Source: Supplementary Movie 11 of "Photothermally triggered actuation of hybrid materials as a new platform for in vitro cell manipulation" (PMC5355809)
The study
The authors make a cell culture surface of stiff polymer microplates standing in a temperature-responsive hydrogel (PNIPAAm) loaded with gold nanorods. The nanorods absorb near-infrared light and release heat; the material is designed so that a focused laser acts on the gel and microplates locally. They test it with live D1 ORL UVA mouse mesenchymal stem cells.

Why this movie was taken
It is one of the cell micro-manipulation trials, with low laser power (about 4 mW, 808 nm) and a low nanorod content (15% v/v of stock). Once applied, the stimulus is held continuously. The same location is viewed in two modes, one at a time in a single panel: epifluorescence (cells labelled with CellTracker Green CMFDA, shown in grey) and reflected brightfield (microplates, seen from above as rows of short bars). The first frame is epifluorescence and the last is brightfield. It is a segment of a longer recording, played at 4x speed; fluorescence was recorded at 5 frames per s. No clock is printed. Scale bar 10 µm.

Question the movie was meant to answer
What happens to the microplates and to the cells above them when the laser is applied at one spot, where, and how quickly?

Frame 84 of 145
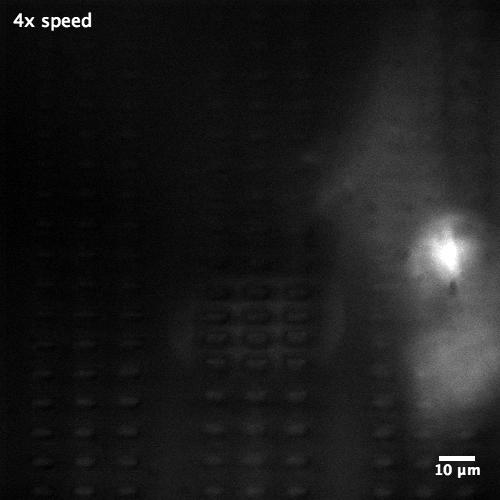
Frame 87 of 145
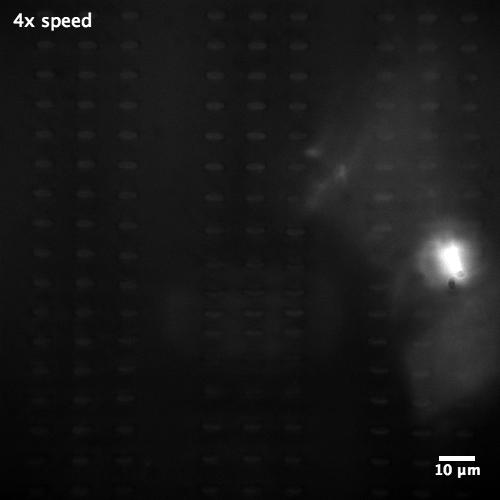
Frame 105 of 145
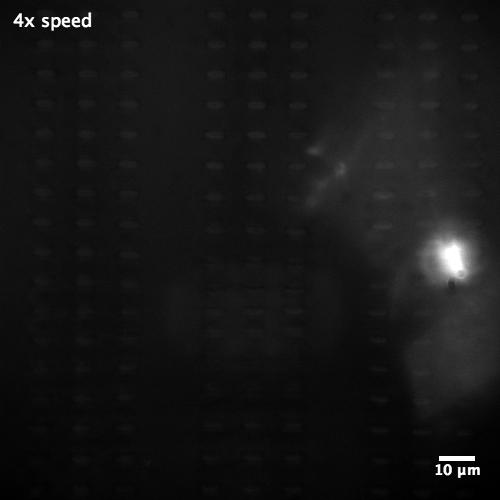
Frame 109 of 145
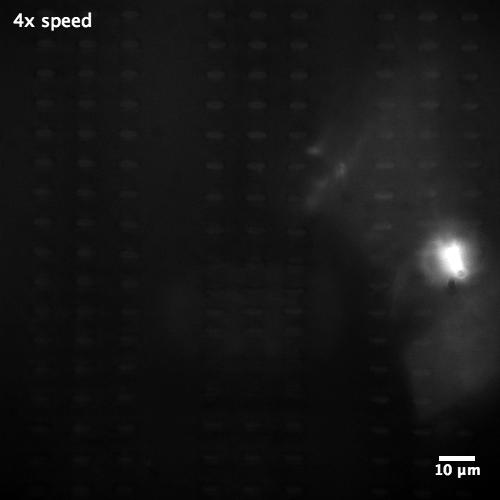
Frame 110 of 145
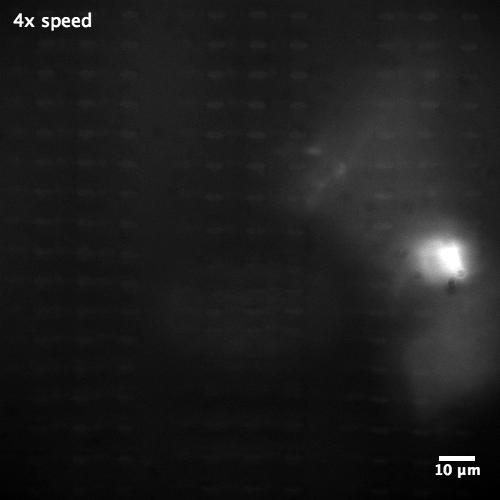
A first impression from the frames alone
Contraction is strongly anisotropic: rows close along the column while plates hardly approach across it. Seen: central rows stand about 5.5 µm apart against about 8 µm elsewhere, a shortening of roughly a third. By eye, the three plates across a row are only a few percent closer than in undisturbed rows. The hazy patch is also elongated across the column, about 48 by 28 µm. A round spot in a uniform gel should shrink more evenly in the plane. Inference: an elliptical laser spot, plate rows that are stiffer across than along, or plates tilting about their long axis could steer the contraction. A cell on the patch would then feel nearly uniaxial squeeze, with its direction set by array geometry or beam shape.

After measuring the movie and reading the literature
Heated gel squeezes plates mainly in one direction
In the one heated patch of this movie, small plates close up by about a third in their thin, easily bent direction but by only 2-4% along their length, an effect the authors designed for and reported.

Cells in this system sit on the tips of small stiff plates held in a gel. When a laser warms the gel it collapses and drags the tips with it. The first reader noticed that rows of plates close along the column while the three plates in a row barely approach each other, and proposed beam shape, directional stiffness or tilt.

The tests that would separate these causes, a measured beam, a rotated array and the same gel without plates, could not be run. The cause is therefore inferred; the closing itself is seen.

In the one patch available, the two tightest gaps measure 5.4-5.8 µm in 6 of 6 column readings, against 8.4-8.5 µm at rest, a shortening of 31-37%. Gaps beside the patch are stretched 10-19%. In the same 3 of 3 rows the outer plates approach by 2-4%, unevenly: most of it is in the left pair. The movie has no light-off plate image, but the authors' marked off and on images of this experiment, read by eye, give -29 to -35% and about -4%.

Plate shape is the likeliest cause. Beam theory makes a 2 x 5 µm plate about six times stiffer along its length. Measured tip displacement differs by about 5-14 times, depending on row and reference lattice, which fits in order of magnitude but proves nothing exact. The paper's comparison of plate shapes is stronger evidence, and in Movie 5, 19 shifted plates move at most 0.6 µm sideways, with the brightest core untrackable. A different gel without plates contracts toward the spot. An oval beam is disfavoured because the patch is not oval this way in other recordings.

Some results go against a simple rule. In Movie 6 the same plate size, in single columns at higher power, moves sideways by 1.25-1.96 µm in five plates of one column, with poor match quality; the paper itself reports such motion. Here too, neighbouring groups lean in by about 0.8 and 2.1 µm, the larger value uncertain because a cell hides the reference and its own movement is smaller. Close grouping may help to hold the triplet's width; this was not tested.

The finding is in the paper: a roughly circular contraction, tips moving along the thin axis, plates chosen to make strain uniaxial, shape comparison in Supplementary Fig. 10, and this movie's tips marked in Supplementary Fig. 22. What remains is two strain values for one patch.

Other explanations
1. Elliptical spot or elongated collapse as main cause (about 7%). For: haze here is wider across (49 x 30 µm). Against: in Supplementary Fig. 10e and Movie 6a the bright patch is round or longer along the column with the same optical setup as described; the authors call the region roughly circular. Beam not measured.
2. Grouping and spacing: main cause about 7%, contributor about 50%. For: closely spaced triplets barely narrow, while plates beside wide gaps, here and in Movie 6a, move sideways. Against: power and nanorod content also differ in Movie 6a.
3. Tilt: not an alternative. Plates are anchored, so tip closure is bending by design; the values are tip strain, not gel strain.
4. Drift, focus or display (about 1%): three frame blocks agree, distant rows hold pitch, and the authors' off/on marks agree.
5. Cell traction: negligible for closure. Cell texture over the lower rows moves 2-4 px upward after light-on and under 0.1 px before. It could contribute to the right-hand 2.1 µm shift.

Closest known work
PMC5355809 (source; passages and figures opened): same movie, same effect and same cause given; it does not tabulate the sideways strain here. PMC10498418 (passages opened): gold-nanorod actuators in a plate-free gel with surface beads; contraction toward the spot, x and y deformation maps, radial strain; cites this system. Different gel, so only an indirect control. Other search hits were seen only as abstract openings. Left as new: two strain numbers for one patch.

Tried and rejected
Centroid refinement failed in the hazy core; template matching replaced it (23, 37). First tracking of Movie 6 returned nothing (31). Second (35) lost 5 and 14 of 35 plates, chiefly those that moved, and made 2 x 5 µm motion look too longitudinal; that claim is withdrawn after edge-based tracking (37), itself weak with 7-15 of 35 plates below 0.5 correlation. Fluorescence before/after light-on as a check on the right-hand lean: the right cell moved left 0.3 px at near-edge spots and up to 2.2 px higher up, growing slowly (30), against about 7 px for the plates, so it does not confirm that the 2.1 µm lean is laser-driven. The ratio of 6-7 is withdrawn (37).

